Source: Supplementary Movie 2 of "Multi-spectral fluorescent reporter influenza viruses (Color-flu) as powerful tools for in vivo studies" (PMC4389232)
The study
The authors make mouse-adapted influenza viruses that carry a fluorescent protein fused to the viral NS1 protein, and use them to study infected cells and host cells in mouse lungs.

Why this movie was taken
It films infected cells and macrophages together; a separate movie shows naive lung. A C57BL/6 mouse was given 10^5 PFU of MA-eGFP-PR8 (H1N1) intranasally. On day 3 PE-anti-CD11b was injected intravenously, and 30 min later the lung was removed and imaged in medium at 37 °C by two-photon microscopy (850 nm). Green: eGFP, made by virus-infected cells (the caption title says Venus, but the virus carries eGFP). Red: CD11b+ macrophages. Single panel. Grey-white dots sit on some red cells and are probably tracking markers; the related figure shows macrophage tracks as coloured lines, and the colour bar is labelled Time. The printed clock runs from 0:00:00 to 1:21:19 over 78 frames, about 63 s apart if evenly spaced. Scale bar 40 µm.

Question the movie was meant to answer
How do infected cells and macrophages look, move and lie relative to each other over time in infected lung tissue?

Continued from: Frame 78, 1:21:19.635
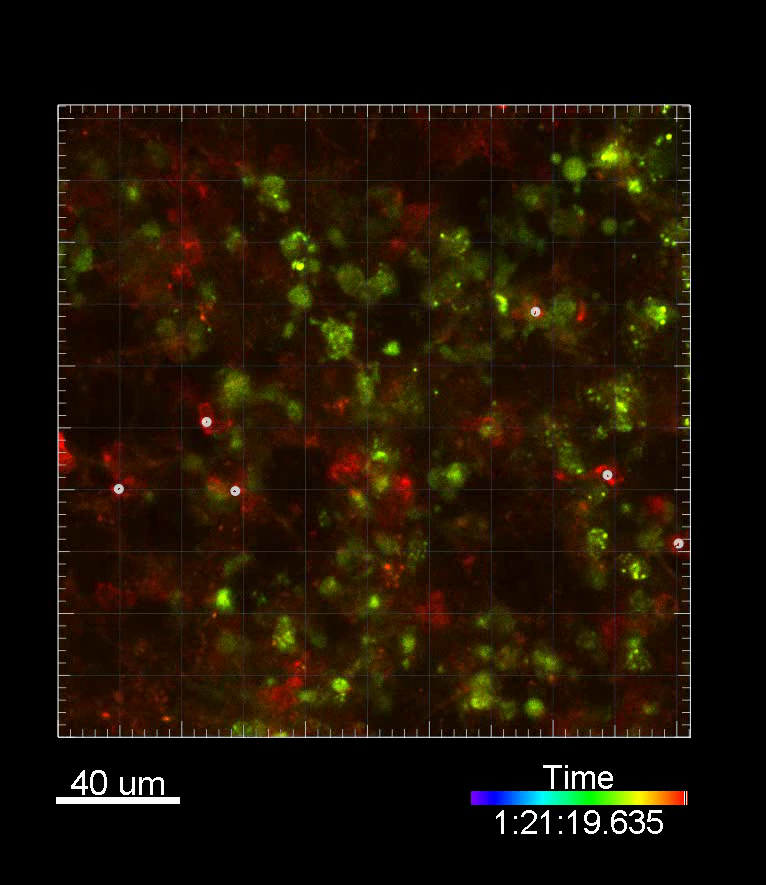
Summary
In influenza-infected lung, infected epithelium typically releases chemokines that recruit CD11b-positive leukocytes, which adhere or crawl while sampling cells. NS1-eGFP reports cells expressing viral genes; on day 3 such cells are already widespread at 0:00. Six marked CD11b-positive cells stay adherent throughout: two end within about 2 µm of their starting points, three within about 3–4 µm, and the one in an infected cluster about 7 µm away, partly tissue drift. Other tracks crawl in bouts. Two travel about 30 and 55 µm before 0:06, search haltingly until 0:17, and are joined by more by 0:27, reaching about 9 µm/min. One faint crawler revisits an infected cluster until about 0:47. Long crawls are absent from 0:48 to 0:59, then one marker without a clear labelled body covers about 65 µm by 1:09. Most infected cells stay in place, but several extend, shed or fragment eGFP-positive lobes, and some small eGFP-positive bodies move by themselves. One eGFP-positive core comes to lie inside a CD11b-positive patch. No engulfment or clearance is demonstrated.

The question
The movie answers partly. It shows that infected cells are numerous, mostly stationary and often grouped, while CD11b-positive cells lie among or beside them and divide into adherent and intermittently crawling behaviours. The 0:00 and 1:21 frames show the persistent adherent cells; 0:16 and 0:27 show crawling tracks, and 0:48 shows passage across an infected cluster. Encounters by crawlers look mostly brief. True contact, uptake and infection of leukocytes remain unresolved because depth is unclear and several tracked cells are faint. CD11b alone does not prove macrophage identity: in naive mouse lung, resident alveolar macrophages are CD11b-negative and intravenous antibody marks the vascular leukocytes [PMC4593833]. The paper's companion movie of naive lung also contains both stationary CD11b-positive cells and cells crawling at about 12 µm/min, so the mixture of behaviours is not by itself a sign of infection.

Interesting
First, a small eGFP-positive core right of centre lay about 6 µm from the middle of a CD11b-positive patch until 0:38, about 3 µm away at 0:48, and within about 1 µm from 0:59 to 1:21, ending with CD11b signal on most sides. The core moved more than the patch. Uptake of infected material, an infected leukocyte or two cells stacked in depth could explain it. I am fairly sure of the approach, and have low confidence in uptake. High-resolution z-stacks, lysosomal labels and viral RNA detection in sorted cells would distinguish these.

Second, compact eGFP-positive bodies appeared and moved. One emerged beside the largest infected cluster at about 0:13, just after a lobe there put out a protrusion; it lengthened from about 6 to 10 µm between 0:34 and 0:45, then became a 6 µm wedge within a minute and stayed compact to 1:21. Another, round and about 5 µm across, covered about 15 µm between 1:09 and 1:13 while its neighbours stayed still. Blebbing, epithelial detachment or an eGFP-carrying leukocyte could explain these. I am fairly sure of the shape change and movement, not their cause. Full z-stacks with epithelial, CD45 and annexin V labels would help.

Third, a crawler repeatedly returned to an infected cluster containing an adherent CD11b-positive cell (0:22–0:47). Local chemokine or a shared septal path could explain this. Confidence is low, because it is one faint track. Chemokine-receptor blockade, vessel and septum labelling, and comparison with randomised tracks would test it.

